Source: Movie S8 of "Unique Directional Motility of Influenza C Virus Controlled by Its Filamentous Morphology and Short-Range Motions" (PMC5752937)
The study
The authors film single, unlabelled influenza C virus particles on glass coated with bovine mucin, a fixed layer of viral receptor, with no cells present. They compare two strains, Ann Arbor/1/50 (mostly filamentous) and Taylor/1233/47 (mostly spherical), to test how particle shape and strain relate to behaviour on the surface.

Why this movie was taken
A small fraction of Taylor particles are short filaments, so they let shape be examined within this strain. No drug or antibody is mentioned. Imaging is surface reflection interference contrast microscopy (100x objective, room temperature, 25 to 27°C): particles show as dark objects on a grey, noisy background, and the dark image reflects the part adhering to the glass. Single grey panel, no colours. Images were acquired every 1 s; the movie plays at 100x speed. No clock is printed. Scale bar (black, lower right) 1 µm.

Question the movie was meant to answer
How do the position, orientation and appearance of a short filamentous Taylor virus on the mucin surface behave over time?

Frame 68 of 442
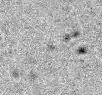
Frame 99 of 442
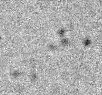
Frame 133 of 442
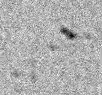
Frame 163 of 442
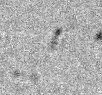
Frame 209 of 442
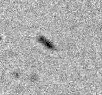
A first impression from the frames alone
One rigid, slightly curved rod rolling about the line between its ends could explain its different contact shapes. The notes treat middle lift, bent contact, short contact and one-end tether as separate release events. Together they look like views of one curved body. The frames show two end contacts about 0.45 to 0.5 µm apart (68, 99-101, 152, 404, 416), a C-shaped or kinked contact (89, 215, 316), a short single contact (310, 334, 429) and a straight rod (114, 286, 365). In 316 the pale-to-bright area lies inside the arc. In 404 and 416 the bright body lies to one side of the line joining the ends, as expected for an arch leaning over. The end spacing is similar at widely separated times and places, which favours particle geometry over patchy mucin. Inference: rolling a curved rod gives an arch (concave side down), an arc (on its side) or a short contact (convex side down). It would also present new HEF spikes without translation. Flexing of a straight filament is the main alternative, and the fully dark straight rods require some flexibility or a very small curvature.

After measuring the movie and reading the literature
Short virus filament flexes; not a rolling banana
One short influenza C filament alternates between straight, bowed, end-only and one-end contacts with the glass, and because it can lie dark and straight for many seconds and clearly curved at other times, a single stiff curved rod rolling over does not explain it.

What could not be tested comes first. Nothing here measures height or turning about the filament's axis, and the order of shapes does not separate rolling from any gradual lift.

The contact shapes themselves are mostly real. Viewing every frame, one short Taylor filament alternates between a dark rod, a bowed rod, two feet with a pale or bright middle, and one-foot contact. Six two-foot runs last at least 10 s; 34 of 410 classified frames have a bright middle, in five episodes. The feet are 0.487 ± 0.045 µm apart in 71 fitted frames, some affected by halo, against a flat length of about 0.61 µm. This suggests the feet are the ends.

One rigid curved body is a poor explanation. In 191 frames dark along the whole rod, sag peaks near zero, with 84% below 44 nm and 1% above 100 nm. Of 14 runs, three are straight within 0.1 pixel (for example frames 1-25, 0.04 ± 0.09) and five are bowed by over 1 pixel, up to 1.86 ± 0.16, about 81 nm. The method was calibrated on synthetic rods. A fixed bow of that size could look straight only with its middle or ends lifted, and should then not be uniformly dark; this last step is inference from interference optics. Short contacts are off-centre in eight of nine comparisons, unlike a convex-down arch; 334-335 is the exception.

Some results oppose my reading. The feet separate slightly as the middle brightens (r = 0.45), whereas a bending filament should pull its ends together; an optical shift is possible but unsimulated. In a few frames the bright body lies on the convex side, as rolling allows, but bright spots beside other particles favour one lab side too.

In other movies, one of three filaments (S5) shows progressive bending and then a two-foot contact. S3 and S4 were only sampled. S3's bow keeps its convex side forward in 100% (rounded) of 227 frames and S4's in 92% of 159, which is not the alternation expected of a rolling rigid bow, but S5 (44%) and this movie (56%) show no such rule.

The paper's Fig 5 shows one-end flapping of this same particle; its text reports J-shaped bending in the other strain and argues against simple rolling. Rolling or crawling of filaments was left open in PMC6107293. What remains new is modest: an end-held contact with lifted middle in two particles. Why the middle releases is unknown.

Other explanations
Rigid curved rod rolling: about 5%. For: similar foot spacing, bows of both signs, intermediate bows (as partly rolled views). Against: straight uniformly dark runs (3 of 14) beside bowed ones (5 of 14), and off-centre short contacts in 8 of 9 comparisons. State order is neutral: straight-pale changes occur both directly (7 and 9) and through bow (9 and 5); bright-middle frames adjoin almost only pale ones, as any gradual lift would.

Flexible filament with weak built-in curvature, possibly also turning about its axis: about 25%, a subset of flexing; not excluded.

Straight filament with only one-end flapping (paper's Fig 5): fits frames 30-32, 50-53, 261-266 but not the two-foot or bowed contacts; about 5%.

Patchy mucin: about 5%. Two-foot contacts at several sites with similar spacing argue against it, but receptor density was not measured.

Two joined spheres: under 5%; dark full-length rods and smooth C shapes (315-316) argue against.

Optical halo or tilted illumination: likely contributes to bright-lobe side and to measured foot spacing (mean dark particle has a rim of +15 south, +8 north); does not by itself remove the dark middle.

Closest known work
PMC5752937 (opened) is nearest: same particle, flapping, J-shaped deformation in Ann Arbor, argument against simple rolling. Left as new: end-held contact with a lifted middle, and measured straight and bowed states in one Taylor filament.

PMC6107293 (opened, passages): influenza A spheres roll on receptor surfaces; says filaments need study for lateral rolling, crawling or caterpillar-like motion. Differs: spheres, no single-particle contact shapes.

PMC6516830 (opened, passages): filamentous influenza A walking on sialic-acid glass; model treats virus as rigid. Differs: different virus and imaging.

PMC7966785 (opened, passages): influenza C cryo-tomography, about 76 nm filament; HEF lattice tolerates different curvatures. Filament bending not found in the passages read.

PMC5366856 (opened, passages): influenza A receptor-exchange motility; no filament bending or rolling in the passages returned.

PMC10214370: listed only, not opened.

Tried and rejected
Bright side against preceding bow: by eye only, mixed (380-391 and 152 on the convex side, as rolling would allow; several others on the concave side), confounded by halo; not used. Transition matrix: neutral. First sag estimator underestimated about 2.5-fold in simulation and was replaced. Halo survey across movies: contaminated by background subtraction of slow particles. Foot fits with a dark middle component give unreliable middles; not used for spacing. Foot-spacing bias from a bright middle was not simulated. Bow against direction of travel in this movie: no relation (56% of 43; r = 0.19).

